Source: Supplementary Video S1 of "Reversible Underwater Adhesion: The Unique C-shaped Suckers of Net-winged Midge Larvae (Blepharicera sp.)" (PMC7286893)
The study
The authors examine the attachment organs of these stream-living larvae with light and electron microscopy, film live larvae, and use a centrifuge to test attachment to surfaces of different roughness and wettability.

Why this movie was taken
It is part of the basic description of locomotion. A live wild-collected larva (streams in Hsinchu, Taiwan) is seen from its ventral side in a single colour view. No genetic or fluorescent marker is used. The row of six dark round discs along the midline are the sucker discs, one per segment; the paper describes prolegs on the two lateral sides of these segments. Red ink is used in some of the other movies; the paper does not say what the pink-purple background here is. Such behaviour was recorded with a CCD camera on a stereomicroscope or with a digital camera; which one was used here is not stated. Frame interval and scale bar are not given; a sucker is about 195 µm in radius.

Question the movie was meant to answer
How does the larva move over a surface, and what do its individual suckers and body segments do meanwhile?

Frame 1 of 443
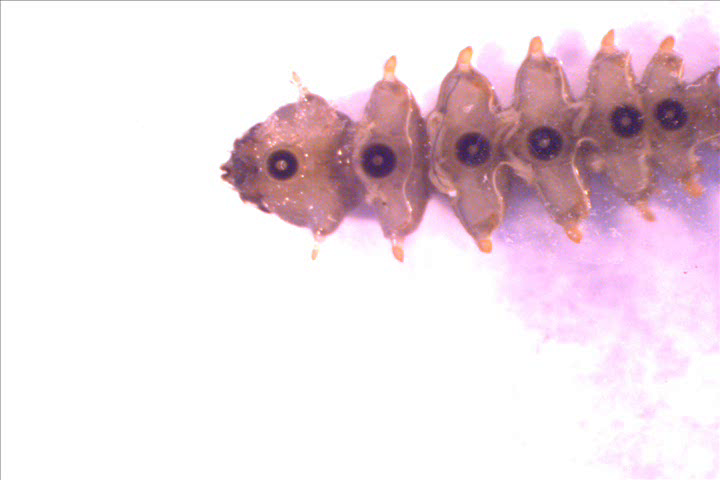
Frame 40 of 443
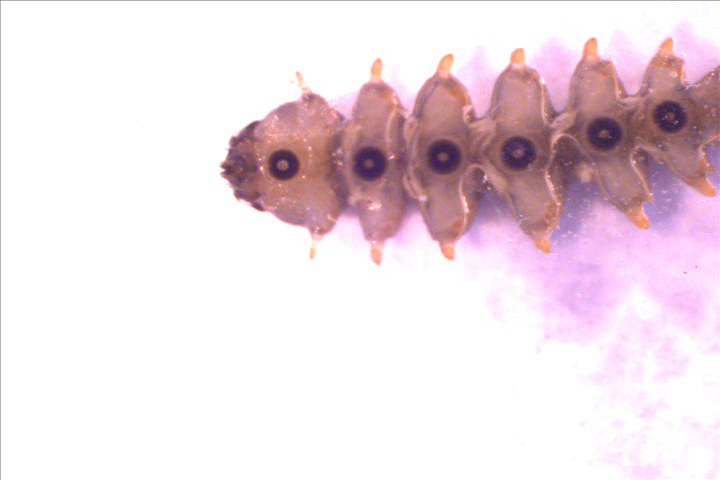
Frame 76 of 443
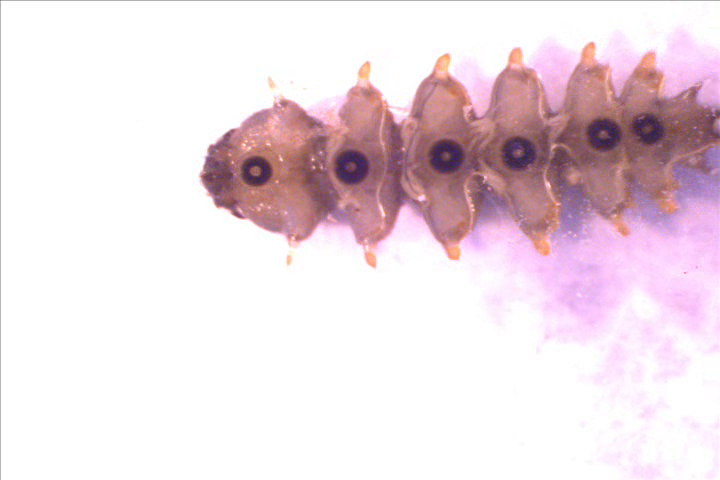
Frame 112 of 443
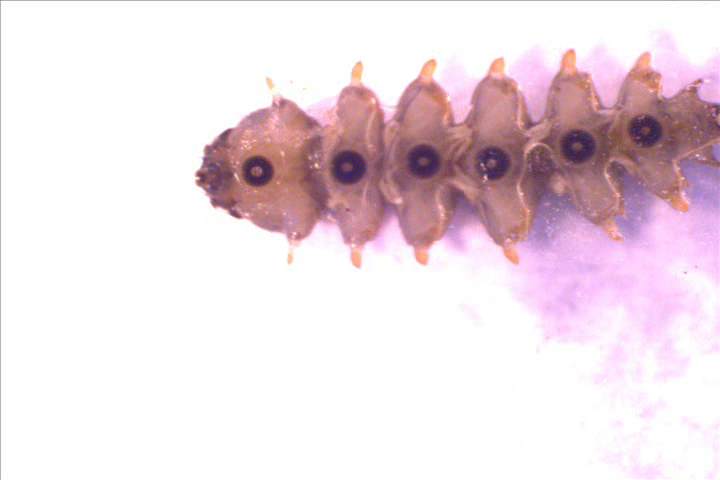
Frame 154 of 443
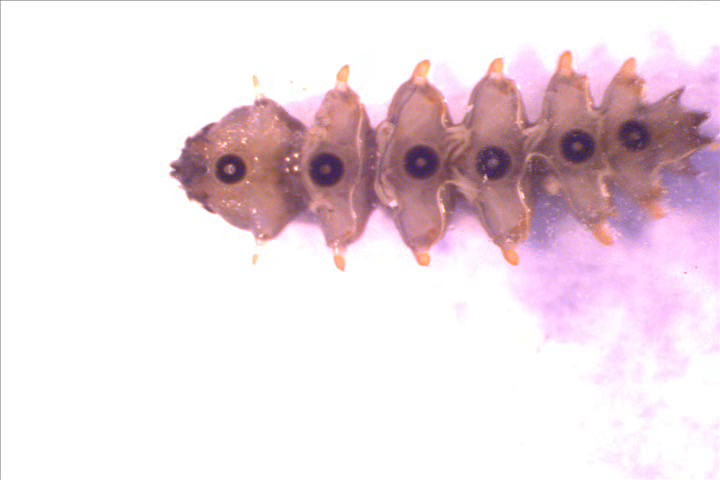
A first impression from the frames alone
Rear suckers leave the track ahead, and the fourth overshoots the line of its neighbours. When the footholds are overlaid by eye, the fifth and sixth suckers do not land on the path of the sucker in front. At the same distance along the track they land roughly 0.2 mm to one side. The fourth keeps stepping sideways until it sits outside the line joining the third and fifth (frames 265-442), further over than any visible foothold of the first three. A straight pull toward the front neighbour should bring a sucker up to the line, not past it, so this weakens the notes' idea that the rear follows the old path. One-sided muscle shortening, oblique proleg thrust or passive swinging of a skewed division could each produce the overshoot.

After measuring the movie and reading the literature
Crawling midge larva's rear travels slantwise, off-track
In one filmed stream larva the rear suckers step obliquely and land about 0.2 mm to the side of the track of the sucker ahead, but the fourth sucker's 'overshoot' is a steady kink in the body, present from the first frame, and not something that develops.

What is untested comes first. Only one larva crawls steadily forward in these movies, so the result cannot be compared across straight, left- and right-turning animals, and nothing here measures muscle, proleg or recoil forces.

The larva advances by a wave of sucker steps from tail to head. I tracked all six suckers and measured every planted position. For the third to sixth, a second centring method agrees within 0.4 px on average. My first drift checks proved weak for vertical motion, so I used two background marks that recover injected shifts: they move about 1 px or less.

The first half of the finding holds in this larva. Seven of seven overlapping footholds of suckers four to six land 18-20 px, about 0.2 mm, beside the track of the sucker ahead; the third lands about 10 px aside, and the second is inconsistent. All 18 steps of suckers three to six are more sideways than the direction to the front neighbour; the second is so in only 3 of 5. Old-track following is rejected for suckers four to six here, and pull to the neighbour alone does not explain the hind steps.

The second half needs correcting. In 5 of 5 cycles the fourth sucker does step further past its neighbours' line, from about 3.7 to about 9 px. But it was already outside at frame 1 (6.5 px), is at 7.4 px in frame 442, and shows no trend. This is a steady kink with a repeating ripple. The fourth sucker sits near the middle of its prolegs (median 0.7 px, SD 2.7), though the third, fifth and sixth sit 2-5 px off, so slight rear tilt is possible.

The simplest account, inferred, is that the rear body travels obliquely while slowly turning and keeping its shape. A rigid fit predicts suckers three to six within 2.5 px in three of four intervals, better than motion along the body. It is worse in the fourth interval, fails for the two front suckers, and a smooth average of neighbours fits about as well. A fixed asymmetry of this animal could explain the kink; another larva whose offset changes sign and, by eye, the one fixed larva in Fig. 3b do not show it as a general trait.

The source paper describes forward and sideways motion and cites slow sideways and re-orientation patterns, but none of its six figures plots footholds. Centipedes that trail footholds use the opposite wave; millipedes share this wave direction. Frutiger's 1998 study was unavailable and may cover this. I score it as an ordinary case of a known kind.

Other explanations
1) Following the old track: rejected for S4-S6 here, 7 of 7 footholds miss by 18-20 px, and drift is about 1 px or less. Seen.
2) Pull to the front neighbour alone: rejected for S3-S6 direction, 18 of 18 steps; S4 landings miss by 5.7-8.7 px. For S1-S3 over a cycle it sometimes fits as well or better. Seen.
3) S4 alone driven past its neighbours: about 10%. S5 and S6 also step too laterally and S4's offset has no trend.
4) Copying the rear neighbour's step: better direction than neighbour pull (rms 7.5 against 11.6 deg) but overestimates the sideways part by about 1.5-4 px for S3-S5.
5) Fixed asymmetry at segment 4 in this larva: about 20%; explains the kink, not the off-tracking. Against it as a species trait: sign change in one other larva, and by eye no S4 offset in the single fixed larva of Fig. 3b.
6) Drift: excluded at this size. Roll: cannot give 18-20 px, but small rear tilt is not excluded.
7) One-sided muscle, proleg thrust or passive swing: untested, inseparable from this view.

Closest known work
Nearest opened: PMC7286893, the source: same movie and qualitative forward and sideways motion; left over here are only foothold measurements in one larva. PMC8565926 (opened at passages): blepharicerid suction, cites Frutiger 1998; no foothold tracks in those passages. PMC9016197 (opened at passages): centipede legs trail the contact point of the leg ahead with a front-to-rear wave; this larva does not, and its wave runs rear to front. PMC8450536 (opened at passages): millipedes and a model with rear-to-front waves; no suckers or lateral tracks in those passages. Frutiger 1998 'Walking on suckers' was not available and not read; it may already describe this motion.

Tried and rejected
Progressive S4 overshoot (no trend). Camera drift: first registrations proved weak in y, red-dot registration unstable; replaced by validated speck and dot positions. Roll: first proleg test had 5 usable S4 frames, repeated with 45; my first statement that S4 lies within 2 px was too strong (SD 2.7). Whole-body rigid motion: fails for S1-S2, narrowed to S3-S6. Path following, neighbour pull and copy-rear. In MOESM3 the S5-S6 steps include both mainly sideways and mainly backward ones, so it was not counted as a repeat. S2 stance creep not interpreted.

